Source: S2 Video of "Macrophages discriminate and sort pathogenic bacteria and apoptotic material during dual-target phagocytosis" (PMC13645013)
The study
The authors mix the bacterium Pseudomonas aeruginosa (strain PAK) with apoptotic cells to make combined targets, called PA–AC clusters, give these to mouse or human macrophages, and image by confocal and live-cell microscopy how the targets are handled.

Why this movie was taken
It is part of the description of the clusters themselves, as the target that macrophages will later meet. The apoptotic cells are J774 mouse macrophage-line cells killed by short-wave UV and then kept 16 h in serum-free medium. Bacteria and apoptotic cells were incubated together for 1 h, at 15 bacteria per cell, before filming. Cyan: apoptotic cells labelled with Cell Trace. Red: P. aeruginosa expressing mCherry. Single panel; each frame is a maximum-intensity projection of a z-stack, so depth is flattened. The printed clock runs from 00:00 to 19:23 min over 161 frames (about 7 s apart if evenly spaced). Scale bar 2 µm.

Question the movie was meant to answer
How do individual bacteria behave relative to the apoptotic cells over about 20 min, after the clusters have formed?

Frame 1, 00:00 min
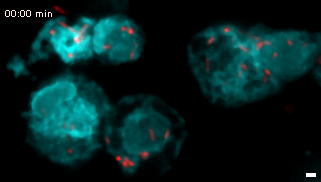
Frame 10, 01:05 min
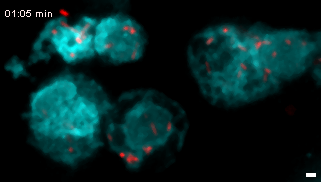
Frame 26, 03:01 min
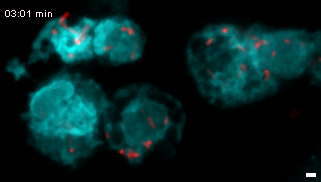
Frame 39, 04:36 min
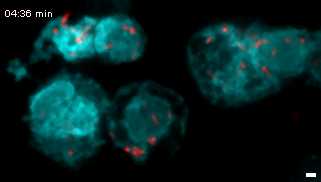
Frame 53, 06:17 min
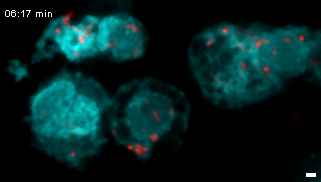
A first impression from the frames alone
A bacterium creeps about 6 µm along the curved wall of a hollowed-out dead cell, turning with the wall, then stops. Seen in frames: one rod starts upright near the outer side of the hollow, lies oblique by about 03:01-08:14 and nearly crosswise at the lower side by 15:30, where it stays to the end. Its long axis turns roughly with the corpse contour, so it looks guided along a boundary. The notes record the path and speed but not this alignment. Neighbours move much less, so corpse rotation accounts for only a small part. Inference: the bacterium may be confined in a space inside or under the corpse membrane and follow its wall, by weak twitching or carried by slowly yielding corpse material. If it moves actively, a dead cell would be a habitat to explore and not only a surface to stick to. The average of about 0.006 µm/s is slow for pilus-driven twitching, which favours confinement or passive transport.

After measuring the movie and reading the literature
One bacterium crawls lengthwise along a dead cell
In a film made to show bacteria held in place by dead cells, 1 of 16 bacteria followed travelled about 5 µm relative to its dead cell, mostly end-first along a curved path in two bouts, and then stopped; what drove it was not tested.

The decisive tests of cause cannot be run here: there are no killed bacteria, no pilus or flagellar mutants and no depth. What can be shown is a movement, in one bacterium.

The film was made to show that Pseudomonas bacteria stay with dead cells. Of 16 red objects followed in two of the corpses, 13 stayed within 0.84 µm of where corpse motion would put them, one was lost, one shifted 2.3 µm during focus changes and is doubtful, and one travelled 5.2 µm. That one is the reported rod. It starts upright at the outer side of the hollow part of the right-hand corpse and ends nearly crosswise at its lower side; its total shift is 6.0 µm and it is then still for the last few minutes. It remains one object in all the frames viewed, including where it overlaps a blurred neighbour. The corpse turned about 7° while the rod turned 58°.

The movement is mainly end-first: 6.4 µm along the rod's axis and 0.4 µm across it, with a pause of nearly five minutes between two advances. Other rods show no such strong lengthwise bias, apart from the doubtful second mover.

Several measurements limit this. Focus-type changes coincide with some steps; leaving them out keeps 5.1 µm but removes the fastest burst. The rear pole follows the front pole closely, but a straight path with the same angles does nearly as well on the median, so this is weak evidence for self-propulsion. The claimed alignment with the outer wall is loose, and the rod lies 2-3.5 µm inside that outline. Its fastest clean speed, 27 nm/s, is below the 55-74 nm/s medians published for pilus-driven movement inside living epithelial cells, although the same order of magnitude. One cyan patch beside the rod's path also drifted by up to 8.5 px in chained matching.

My leading inference is slow active crawling, at about even odds. Carriage through a local channel by yielding or flowing unlabelled material is the main rival.

The paper reports that 100 of 115 bacteria remained associated and that bacteria maintain their positions. Association was scored, so this rod fits the percentage but not the wording about position. Fig 3 could not be opened in two attempts. Nearest known is pilus-dependent movement in living epithelial cells (PMC6703432). What remains new is a single example in a cell killed beforehand. Staying with a dead cell need not mean staying still, but one rod cannot say how common this is.

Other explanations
1. Passive transport in a local channel, by unlabelled fluid, membrane or yielding material, about 28%. For: slow, one-way, stops near dense cyan, and a channel would also give lengthwise motion. Against: cyan patches nearby moved only 0-5 px in direct matching, though chained matching gave up to 8.5 px at one patch on the rod's side (205,80), so local yielding is not excluded.
2. Flagellar pushing of a confined cell, about 12%. For: axial motion. Against: multi-minute pause and nm/s speeds. Untested.
3. Focus, projection tilt or identity swap, about 7%. Against: continuity in frames 90-111; 5.1 of 6.4 µm lies outside focus-suspect intervals; <=0.5 px shift at the two largest jumps. For: some angle change may be tilt in depth while the rod dims early on.
4. Corpse rotation or drift, about 3%. Against: rigid fit explains <1 µm.

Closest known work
Nearest, PMC6703432 (opened, passages): P. aeruginosa PAO1 disperses in the cytoplasm of living epithelial cells using type IV pili; pilA and pilT mutants appear stationary; medians 0.055-0.074 µm/s in the flagellin mutant. Same: slow movement of this species within a host cell. Differs, and is what is left as new: a cell killed beforehand, bacterium added afterwards, one rod's path of ~5 µm with a pause and stop. Cause not shown here.
PMC8853526 (opened, passages): pilus-dependent cytoplasmic spread and flagellar swimming in blebs; motility loss at host permeabilisation is attributed to antibiotic entry. Infection precedes death.
PMC5158079 (opened, passages): same species binds extruded apoptotic and necrotic cells; the passages returned do not describe movement within a corpse.
PMC2346716 (not in the open collection): bleb-niche motility, known only through citations.
PMC8291582, PMC5385500 (not opened; search openings only): twitching on other surfaces.

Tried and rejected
Outer-wall guidance as stated: not supported. Corpse rotation as cause: rejected. Focus shifts as sole cause: rejected, but they remove 1.3 µm and the highest speed peak. Trailing-pole following as strong proof of self-propulsion: withdrawn, since a straight path with the same angles gives a similar median (0.23 against 0.18 µm). 'Too slow for twitching': weakened, not removed. The rod at (243,66) as a second case: not accepted, because its ~2.3 µm shift falls largely in the focus-changed frames 68-75, where it dims and reappears higher. A lower-right pair pivoted and vanished; the tracked member was lost at about frame 114. Earlier automatic tracking of all red peaks mixed in clock text, scale bar and rods in the moving lower corpses, so it gives no count.

